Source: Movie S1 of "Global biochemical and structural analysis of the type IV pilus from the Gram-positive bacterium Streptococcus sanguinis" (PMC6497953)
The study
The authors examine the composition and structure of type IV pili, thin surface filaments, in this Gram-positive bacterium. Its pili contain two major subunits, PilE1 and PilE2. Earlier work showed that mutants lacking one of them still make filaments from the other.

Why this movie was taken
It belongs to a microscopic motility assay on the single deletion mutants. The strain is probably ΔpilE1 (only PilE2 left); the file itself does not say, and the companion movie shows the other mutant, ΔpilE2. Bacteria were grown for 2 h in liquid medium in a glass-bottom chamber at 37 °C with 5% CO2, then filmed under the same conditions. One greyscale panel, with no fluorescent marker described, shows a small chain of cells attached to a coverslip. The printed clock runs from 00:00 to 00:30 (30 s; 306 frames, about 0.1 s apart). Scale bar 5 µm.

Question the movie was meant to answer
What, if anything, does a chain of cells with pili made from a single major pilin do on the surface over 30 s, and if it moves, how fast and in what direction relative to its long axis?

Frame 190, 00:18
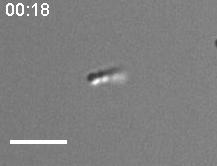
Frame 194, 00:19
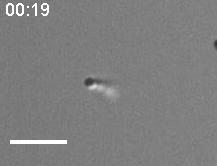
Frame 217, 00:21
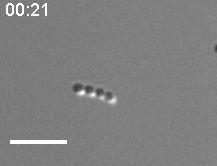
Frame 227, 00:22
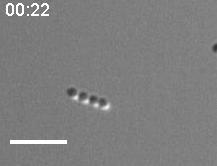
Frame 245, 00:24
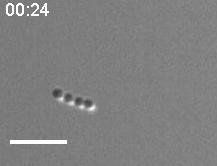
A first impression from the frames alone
The chain's built-in bend switches side after landing and stays switched, as if the chain rolled about its long axis. In nearly all sampled frames from about 53 to 218, the line of cell centres bends to one side, by about 5-15° between first and last segments in my by-eye reading. The same side is kept through large turns in the plane. By frame 227 the chain is straight or bent slightly the other way, and by 236-253 it bends the other way by about 5-10°. It stays so to the end, apart from a nearly straight frame 279. Orientation-matched pairs agree (frame 132 or 218 against 227 or 244; frame 70 against 306), so the directional shading of the contrast does not easily explain it. Notes 4 and 11-14 treat the chain as a stiff rod turning in the plane, and do not mention the reversal. A stiff bent rod cannot reverse its bend by in-plane rotation: it must roll about half a turn, or flex at the joined walls. Rolling is attractive because the switch falls between frames 218 and 227, when Note 14 reports a change to sideways travel, and pili pulling from one flank of round cells would apply a rolling torque. If so, broadside travel could be partly rolling, and the bend could serve as a marker-free readout of roll. The sideways shift of roughly 0.5 µm is less than half a roll without slip would give, so slip or flexing must be considered.

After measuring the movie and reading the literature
Gliding bacterial chain switches its bend; cause unclear
In one movie, a crawling chain of four round bacteria, bowed slightly to one side for most of the time, straightened and bowed the other way within about three seconds and stayed so to the end, but the movie cannot tell whether it rolled over or flexed at its joints.

What cannot be settled comes first: the test that would show rolling, a mark on the cell surface, does not exist in this movie, and cell texture did not serve as one.

Streptococcus sanguinis grows as short chains of round cells and drags itself over glass with retracting pili. Does the slight bow of one four-cell chain change side after its lifted tail lands, and did the chain roll?

The reversal is seen, in one chain of the two filmed. Two shading-aware fits of the four cell centres put the bend at about +10 degrees in frames 213-219, zero at 226, and -12 to -15 degrees from 244 on, apart from one excursion. Tracking noise is about 1 degree, and synthetic bends of 12 degrees come back with the right sign. At equal body angle the bend is +6 to +10 before and about -10 after; 79 of 80 frames from 227 on are negative. Against a fixed bow, the first second was also weakly negative.

The cause is untested. For rolling: after landing, the rate of bending follows sideways speed (r = -0.73 in 213-290), travel of 1.1-1.75 µm would allow half a roll, and the bend partly retraces when travel reverses. A roll with slip fits frames 213-306 with R2 0.89, at twice the real cell radius. Against: the striking correlation of bend with summed travel (-0.94) is matched in 16 of 77 windows of this movie and 4 of 78 of the companion; no-slip rolling does no better than a straight line where it works and fails before the lift. The coupling also changes sign between the two periods.

For flexing: in the companion, all eight of the largest fast steps change the bend by 6-10 degrees with at most 0.16 µm of sideways travel, confirmed on dark and bright centres separately. That chain very probably flexes at its junctions. Against: simple elastic bending predicts bend proportional to sideways speed, and the correlation is near zero. I put flexing at 65% and rolling, wholly or partly, at 25%.

The paper reports speeds and train-like motion; Fig. 8 and the full supplement show no chain shape. The DpilE2 inset matches this movie's first frame, track and speed, so the strain is very probably DpilE2. The nearest paper opened, PMC4832360, describes kinked motion and a crabwise mutant, but in the passages read no bend reversal or rolling. What is left as new is one well-measured event in one chain.

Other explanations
1. Rolling about the long axis, with slip and possibly mixed with flexing (about 25%; inferred, no roll marker resolved).
For: in 213-290, bend rate against sideways speed r = -0.73, and main-movie sideways motion set against companion bend never reaches that (maximum 0.47). The bend partly retraces when sideways travel reverses (263-273: -0.19 µm, +7 deg). Sideways travel is 1.14 µm in 213-240 and about 1.75 µm in range over 213-290, against about 1.3-1.5 µm for a no-slip half roll; the first reader's 0.5 µm is the 222-228 burst only. With slip allowed, a roll curve fits 213-306 with R2 0.89 at an effective radius of 1.0 µm, twice the cell radius (linear 0.79).
Against: the striking bend-against-summed-travel correlation (r -0.94) is not diagnostic: |r| of 0.94 or more occurs in 16 of 77 main windows and 4 of 78 companion windows of that length (overlapping windows). The rate correlation reaches 0.73 in 8 of 77 main and 0 of 78 companion windows. At a radius near the real one the roll curve gives R2 0.86 over 213-290 but a straight line gives 0.88; it drops to 0.63 over 213-306 and to -6 before the lift (best slip fit there 0.31). The companion's best roll curve is R2 0.40. The coupling has the opposite sign before landing. Cell appearance at matched angle shows no clear jump.
2. Lasting junction change during the tail lift (about 7%). For: rear spacing 0.81 µm before, 0.84-0.85 after. Against: that change is complete by about frame 209, before the flip, and the bend is reversible at 263-286.
3. Shading, focus or tracking artefact (about 3%). Against: two models, dark and bright centres, matched angles and synthetic controls agree.

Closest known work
Nearest: PMC4832360 (opened, passages). Same species and assay; wild-type train-like motion 'with sometimes marked kinks', and a DpilK mutant that crawls 'crabwise' and often reverses. Same: chains travelling sideways. Left as new: the measured reversal of one chain's bend, and bend changes of 6-10 deg per second in the companion chain.
PMC11121087 (opened, passages): pilin mutants of another S. sanguinis strain, chain speeds only in the passages read.
PMC9870892 (opened, passages): Flavobacterium cells shown by surface labels to rotate about their axis while gliding. Same idea of roll, proved with a marker; different motor, organism and cell form.
PMC12286601 (abstract opening only): gliding cyanobacterial filaments, reversals and plectonemes.
PMC6497953: the source.
Eight searches found no report of bend reversal or rolling in pilus-driven coccus chains; only openly licensed papers and abstract words were searched.

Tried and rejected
- Single rigid bent rotor for the whole movie (ellipse fit): misfit 1.6 deg rms, partly tracking bias.
- No-slip roll curve for all windows: acceptable only in 213-290, where a line does as well.
- Bend against summed travel as proof of roll: the look-elsewhere check shows such correlations are common.
- Bend following in-plane turning: bend rate against turn rate 0.25 before, 0.13 after; bend against turn rate -0.28, -0.46; none significant.
- Elastic bend proportional to sideways speed: r about 0 in main, -0.23 in the companion.
- Companion sub-windows: bend against summed travel -0.78 in frames 1-160, 0.57 in 160-309; bend rate against mean sideways speed 0.02 overall, but 0.31 against the rear cell's, which enters the bend itself.
- Cell texture as a roll marker: not discriminating.
- Absolute blob-centre bends in main: biased by shading, used only for change.
- A first run on the companion crashed before fitting and was redone.

